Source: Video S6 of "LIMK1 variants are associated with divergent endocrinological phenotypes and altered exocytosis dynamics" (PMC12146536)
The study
LIMK1 phosphorylates cofilin and so controls actin remodelling. The authors test two patient missense variants, G511A and A43T, in patient cells and in rat insulinoma INS-1 cells, which secrete insulin.

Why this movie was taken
It is the unprocessed, whole-cell version of the A43T recording; matching movies exist for wild-type and G511A LIMK1. INS-1 cells stably express human LIMK1-A43T and were transiently transfected with NPY-pHluorin, a vesicle cargo tagged with a pH-sensitive GFP that is quenched at acidic pH and fluoresces at higher pH. Single greyscale TIRF panel, presumably this reporter; the white line presumably outlines the cell. In the assay, cells were imaged for 15 s in low glucose/potassium buffer, then 60 s in high glucose/potassium buffer, every 0.2 s. Which part this file covers, its playback speed and scale are not given.

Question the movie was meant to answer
When, where and for how long do exocytosis events appear in a cell expressing this LIMK1 variant, and how bright are they?

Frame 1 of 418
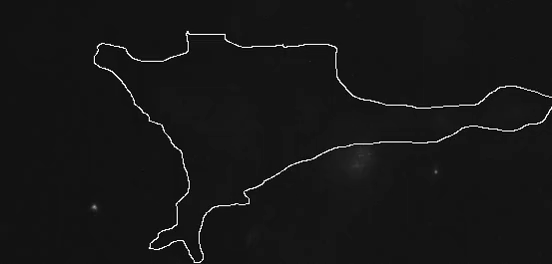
The outlined cell is an INS-1 beta-like cell, spread flat with short protrusions at one end and a long process at the other, and its insulin granules carry NPY-pHluorin. The granule lumen is acidic, so the reporter is quenched while a granule is stored. When high glucose and potassium depolarise such cells, voltage-gated calcium channels open, calcium drives SNARE-mediated fusion, and the fusion pore lets protons out. The pHluorin then lights up, and the flash fades as NPY escapes or the granule reseals and reacidifies. TIRF restricts this view to the membrane against the coverslip.

Cortical actin can both hold granules back and help tether them or drive fusion. LIMK1 phosphorylates cofilin and so inhibits its severing of actin filaments. The experiment asks how release looks with the A43T variant, presumably the one expressed here.

At this moment the cell is quiet: its footprint is almost uniformly dark, with no clear fusion flash, as expected if its granules are closed and acidic. This darkness cannot show how many granules are docked. The two small spots and the hazy patch beyond the outline are probably neighbouring cell material or debris, so I would not count them as this cell's exocytosis.

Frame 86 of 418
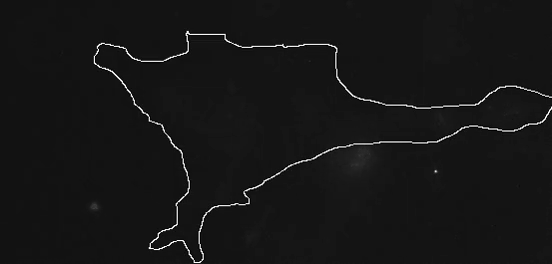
The cell shows no sudden fusion flash over these frames, but its footprint is not wholly dark. One dim, stationary NPY-pHluorin spot sits in the middle of the long process's swelling from about frame 36 to 84, brightening slowly over some 10 s. A granule that opens should light up within a frame or two and then fade, so this is more likely one incompletely acidified vesicle held near the membrane. The isolated spot beside the cell body also sharpens slowly over this time, so a gradual focus drift may account for part of the rise.

At frames 82 to 86 that outside spot blurs abruptly while the one near the process sharpens, which points to a shift or tilt of focus. The steady spot dissolves in the same frames, and a faint mottling appears in the swelling and the stretch leading to it, probably stored vesicles brought into better focus.

The study's processed recording of this swelling matches this file frame for frame, offset by nine frames. By its clock each frame is 0.2 s and the high-glucose, high-potassium buffer starts at about frame 85. Adding it could cause the focus jump. The cell is therefore quiet at rest and only just stimulated here, so this silence says nothing yet about A43T.

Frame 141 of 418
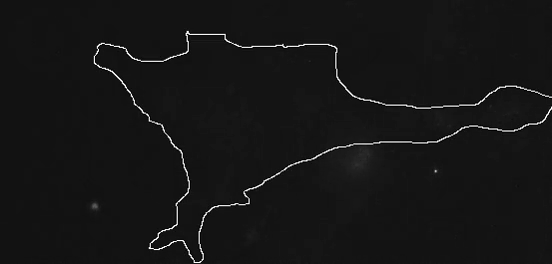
The cell begins to secrete, probably within the first second of stimulation. In the swelling of the long process a compact NPY-pHluorin spot lights up at frames 88 to 91, about 1 s after the high-potassium buffer, and goes dark in two frames. Two more follow at frames 94 to 97, one nearer the upper margin lasting only 0.4 s, and another at frames 115 to 118, about 6 s in. That fits depolarisation and calcium entry fusing granules that were already docked and primed.

The site of the frame 117 flash lights up again, more dimly, at frames 127 to 132, within about 0.1 µm and after several dark frames. This could be a second granule using the same docking site or one granule reopening.

Focus is still displaced, and the faint steady mottling in the process is probably a result of that. The flashes rise and fall in a few frames while the spots outside the cell change slowly, so focus alone explains them poorly. A vesicle briefly moving toward the membrane remains possible. The cell body shows nothing comparable, only a very faint soft patch for 0.6 s near frame 102, too weak to count. None of this can be assigned to A43T without the wild-type comparison.

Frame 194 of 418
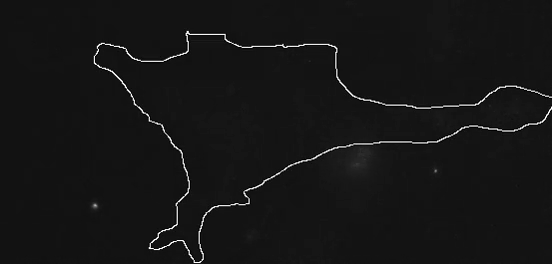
The cell is now in its busiest stretch of probable secretion, all in the swelling of the long process. At frame 143, about 12 s into stimulation, a granule produces the brightest NPY-pHluorin flash so far. It appears within one 0.2 s frame, has faded by about half in the next and is gone in the third. A second flash follows at frames 144 to 146, about 1.4 µm away, so at least two granules are involved.

Dimmer flashes come at frames 154 to 160, at the site that lit twice in the last interval, with a neighbour at 158 and 159; these make up the brief cluster seen at frame 159. Single spots follow at 177 to 181, 187 to 188 and 190 to 193, the last two about 20 to 22 s into stimulation. The spots outside the cell change only slowly.

Most of these flashes last 0.4 to 1 s and end within a frame or two. In beta cells such a flash reports the lumen neutralising through a narrow fusion pore, and its sudden end reports cargo leaving (PMC6557626). No spreading cloud is seen here, so rapid closure or movement from the membrane is not excluded. The recurrence at one place suggests a docking site used repeatedly. The broad cell body shows no comparable flash.

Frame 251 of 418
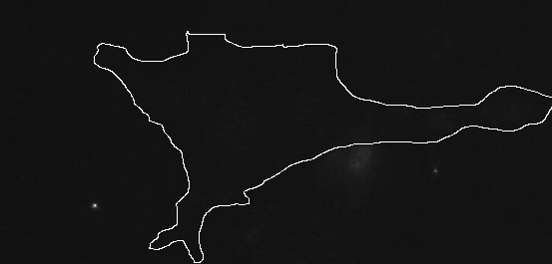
The cell keeps releasing from the swelling of its long process, though flashes now come less often. After a dim spot near the upper margin at frames 195 to 202, a small NPY-pHluorin flash appears at frames 212 to 214, about 26 s into stimulation, at the site already used in earlier intervals. A soft, weak one follows near frame 219, and a single-frame spot at 223 lies nearer the upper margin.

The main event is at frames 237 to 240, about 30 s in. A granule toward the far side of the swelling switches on within one frame, holds near full brightness for about 0.8 s, then collapses to the background in one more frame. A plateau followed by a sudden loss fits a pore that stays narrow, neutralising the lumen, and then widens to let NPY out. Resealing would need very fast reacidification to look like this, but no clear cloud of cargo is seen, so departure from the membrane remains possible.

The separate positions show that several granules are involved. The faint speck beside the first site, seen for many frames before, is a steady spot rather than an early stage of the frame 213 flash. The cell body remains silent. Perhaps the process holds more releasable granules, or its calcium entry or cortical actin favours fusion; this movie shows neither, nor whether A43T is responsible.

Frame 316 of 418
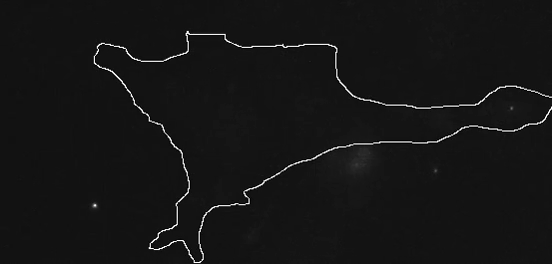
A granule in the middle of the long process's swelling has just opened, probably fusing with the membrane. A very faint glow is present from about frame 312 and the NPY-pHluorin signal then jumps within one 0.2 s frame to a bright compact spot at 316, about 46 s into stimulation. The spots outside the cell hold steady, so focus does not explain it. The signal is still on, so its duration is unknown.

Earlier in the interval a moderate flash builds over frames 265 to 268 near the upper part of the swelling and is gone by 270, about 36 s into stimulation. Weaker, softer ones appear near frames 260 and 273, the second by the lower margin and barely above background. Between these and frame 312 the swelling stays dark for about 8 s.

Probable fusions are therefore becoming rarer, as expected if the granules docked and primed at the start are being used up and refilled slowly. Focus is returning to its resting state and blurs spots in the process, so some dim flashes may be missed. High potassium is the likelier driver, since glucose metabolism usually takes minutes to trigger secretion. So late an event could be a slowly primed granule or one newly delivered through cortical actin, a step LIMK1 could influence; this movie cannot separate them.

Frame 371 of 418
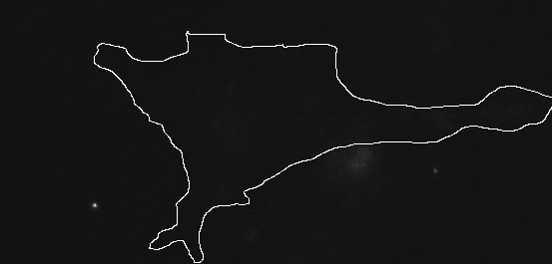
The granule that opened in the swelling of the long process holds its NPY-pHluorin signal for about 1 s and then loses it. The spot stays near full brightness through frame 320, falls by about half at 321 and is only a trace from 322 to 325. From its onset at frame 316 the flash lasted about 1.2 s, and most of it was lost in roughly 0.4 s. The spots outside the cell stay steady, so the loss is not a focus change.

In beta cells a flash that ends so abruptly reports cargo leaving through a pore that has widened after a narrow start (PMC6557626), so release is probable. No clear spreading cloud is seen, and movement out of the TIRF layer or very rapid resealing remains possible.

No further flash rises above background in the process or cell body through frame 371, about 57 s into stimulation. This quiet of more than 9 s is among the longest since stimulation began, after a first 20 s that held most of the flashes. Few remaining primed granules, falling calcium entry or slow delivery through cortical actin could explain it, and this movie does not distinguish them.

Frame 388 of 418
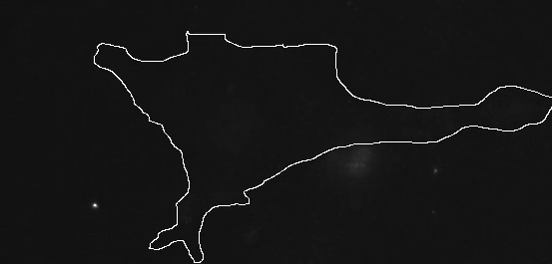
A granule in the middle of the long process's swelling has probably opened again. A compact NPY-pHluorin spot rises over frames 380 and 381, holds to 384 and is gone at 385, while the spots outside the cell stay steady. The flash lasted about 1.0 s, some 59 s into stimulation and so within the last second of the 60 s high-potassium period.

The loss takes a single 0.2 s frame. After endocytosis in other secretory cells, vesicles usually take several seconds or more to reacidify, so this favours NPY escaping through a widening pore. No spreading cloud is seen, though, and a vesicle briefly entering the TIRF layer remains possible.

The spot lies within about 0.1 µm of the frame 316 event, too close to separate. It may be a second granule at the same docking site, or the same granule opening twice without emptying. The cell body shows no flash.

At frame 388, after the stimulation period, a very faint speckling appears at once in the lower protrusions at the other end of the cell. It is spread over many vesicles, unlike a single fusion, so something has begun to act on the stored granules there.

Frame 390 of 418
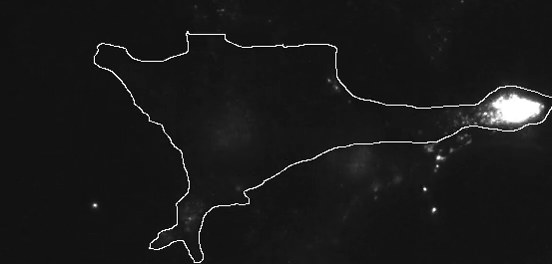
The cell's hidden granule store lights up almost all at once: the swelling of the long process goes from dark at frame 388 to densely speckled at 389 and saturated at 390, about 0.4 s. The lower protrusions at the opposite end of the cell brighten in the same frames, as do vesicles just outside the outline, while the isolated spot beside the cell body holds steady, so focus is an unlikely cause. This is probably not mass exocytosis but an added alkalinising agent, commonly ammonium, which neutralises closed granules; in INS-1 cells it brightens NPY-pHluorin granules about nine-fold (PMC4474633). It starts less than a second after the 60 s stimulation ends, and whole-cell recordings of two other cells in this study also end with a wholesale brightening.

If so, a large labelled store was present, while only about twenty brief flashes were seen during stimulation. The store crowds the swelling, with a few vesicles at the lower protrusions and upper shoulder. Release confined to the swelling may thus reflect where labelled granules lie near the membrane, rather than local actin or calcium. Whether A43T affects this layout or the amount of release remains open.

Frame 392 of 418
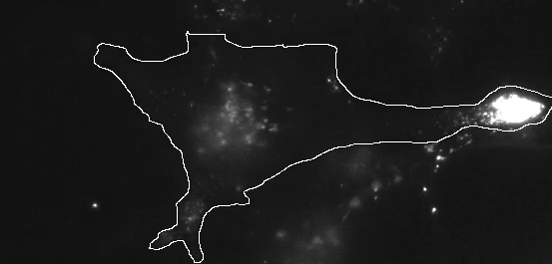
The alkalinisation now reaches the cell body, where a second store of NPY-pHluorin vesicles lights up: a faint central glow at frame 390 becomes a hazy cluster with distinct spots by 391 and brightens further by 392. Vesicles in neighbouring cells, above and below, also brighten, while the isolated spot beside the body stays steady. This further supports added ammonium or a similar agent over secretion.

The body reaches half of its rise about 0.4 s after the swelling. A front sweeping in from the process side does not explain this, because the lower protrusions, at the far end of the cell, rose with the swelling. The neighbour's hazy mass below rises together with this body. The order is therefore thin outlying parts first and thick central parts last, as if the agent seeps under the cell from its edges, or as if deeper and more crowded granules neutralise more slowly.

The cell body thus does hold labelled vesicles. The haze suggests that many lie deeper, perhaps in a perinuclear pool including Golgi-derived granules, with fewer near the membrane. That would fit the body's silence during stimulation, but reluctant fusion of its membrane-near granules remains possible. The swelling is saturated, so its granules cannot be counted.

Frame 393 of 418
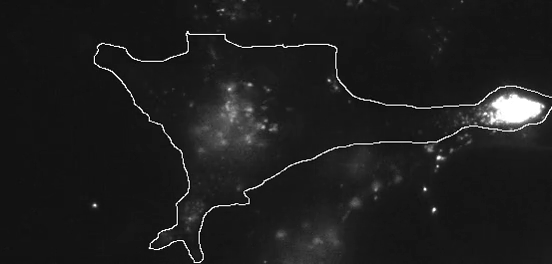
The cell body's NPY-pHluorin vesicles are still brightening clearly, though the rise has begun to slow: the gain from frame 392 to 393 is about two thirds of the previous one. The spots seen at frame 392 keep their positions and the haze around them strengthens. That is expected if the presumed alkalinising agent is bringing the last acidic lumens toward neutral. In other cells ammonia crosses membranes quickly, so the remaining rise may reflect its arrival beneath the cell or the buffering inside each granule.

The vesicles brighten in place and none visibly flashes and disappears, unlike the brief events in the swelling. That fits closed granules being neutralised with their cargo kept inside, though 0.2 s is a short test. The body's spots rise nearly together, and part of the cluster's margin facing the process is among the last to rise, which again speaks against a front coming from the process. The shaft and the lower protrusions are almost level by now, while the thick body and the neighbour's mass below are still climbing, so the centre-last order continues. The swelling remains saturated, so any further rise there is hidden.

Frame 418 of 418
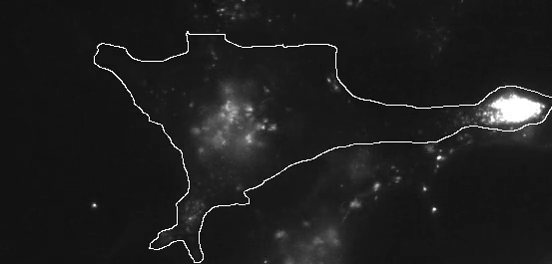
The cell's NPY-pHluorin store stays unmasked to the end: the vesicles of the body and process remain bright for about 5 s, and the earlier rise levels off by about frame 398. Sustained signal supports neutralised, mostly closed granules retaining their cargo, unlike the brief flashes during stimulation.

Within this plateau a few of the body's vesicles change. The uppermost bright one is lost within about 1 s, near frames 402 to 408, after blurring slightly. Its bright neighbour just below fades slowly from about frame 400 to the end. Because a neutralised granule no longer flashes when it opens, the quick loss could be cargo release, but vesicle movement out of the TIRF layer fits as well, and better fits the slow fade. A diffuse patch low in the cluster becomes more distinct; it could be vesicles drifting closer to the membrane or, as ammonium causes in other cells, acidic compartments swelling.

Overall, this cell shows about twenty brief candidate fusions, all in the swelling and most in the first half of stimulation, against a much larger labelled store. Linking their number or timing to A43T needs the wild-type comparison.

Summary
INS-1 cells store NPY-pHluorin in acidic granules, where it is quenched. Depolarisation admits calcium, SNAREs fuse granules with the membrane, and the neutralised cargo lights up until it escapes or the granule reseals and reacidifies. LIMK1, by inhibiting cofilin, can alter the cortical actin that restrains or supports this.

The study's processed recording of this cell's swelling matches this file frame for frame, offset by nine frames. By its clock each frame is 0.2 s, the high-glucose, high-potassium buffer starts at about frame 85 (17 s into the file) and stimulation ends at about frame 385. At rest the cell showed only one dim, steady spot in the swelling of its long process. About 1 s after stimulation brief flashes began there and continued, increasingly rarely, to frame 384. No comparable flash appeared in the cell body.

At frames 388–390 vesicles in the lower protrusions and the swelling lit up en masse, followed by those in the body and neighbouring cells, and most stayed bright to the end. This was probably an added alkalinising agent, such as ammonium, unmasking closed granules rather than mass exocytosis. Much labelled cargo therefore remained inside the cell.

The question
When: about twenty candidate exocytosis events, beginning about 1 s after stimulation. Roughly thirteen fall in the first 23 s (including frames 91, 96, 117, 143, 145, 178 and 187), about six in the next 20 s (including 213, 238 and 268) and two in the last 17 s (316–321 and 380–384). Where: all in the process's swelling, within an area about 3 µm across. How long: most last 0.2–1.2 s and end within one or two frames; a few dim ones last longer. How bright: most are dim, but the one at frame 143 stands about 110 of 255 display levels above background, and those at 187–188, 237–240 and 316–321 about 65. All are small beside the unmasked store, which saturates.

Fusion is inferred without a visible cargo cloud. Focus jumped as the buffer arrived and recovered slowly, blurring spots in the process later on, so some late dim events may be missed. Any effect of A43T needs comparable counts from wild-type and G511A cells.

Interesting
First, labelled vesicles crowd the process's swelling, with a smaller, hazier pool in the body (frames 390–418). The swelling could be a granule store supplied along microtubules, or simply thicker or closer to the coverslip. The uneven signal is clear; its cause is uncertain. Mapping granules and membrane in three dimensions across genotypes, with and without nocodazole, would test this.

Second, some places in the swelling flash repeatedly within about 0.1 µm: one near frames 117, 129, 157 and 213, another at 316 and 382. A docking site may be refilled, or one granule may reopen without emptying. The recurrence is visible; I cannot choose between the causes. A second, pH-insensitive cargo label would show whether each flash empties a granule, and calcium and F-actin imaging would show what marks the site.

Third, the thin process and lower protrusions unmask together, and the thick body follows about 0.4 s later, together with a neighbour's hazy mass. The agent may seep under the cell from its edges, or deeper granules may neutralise more slowly. The order is clear, and it argues against a front arriving from the process side. A tracer dye added with the agent, and calibrated granule pH, would distinguish them.

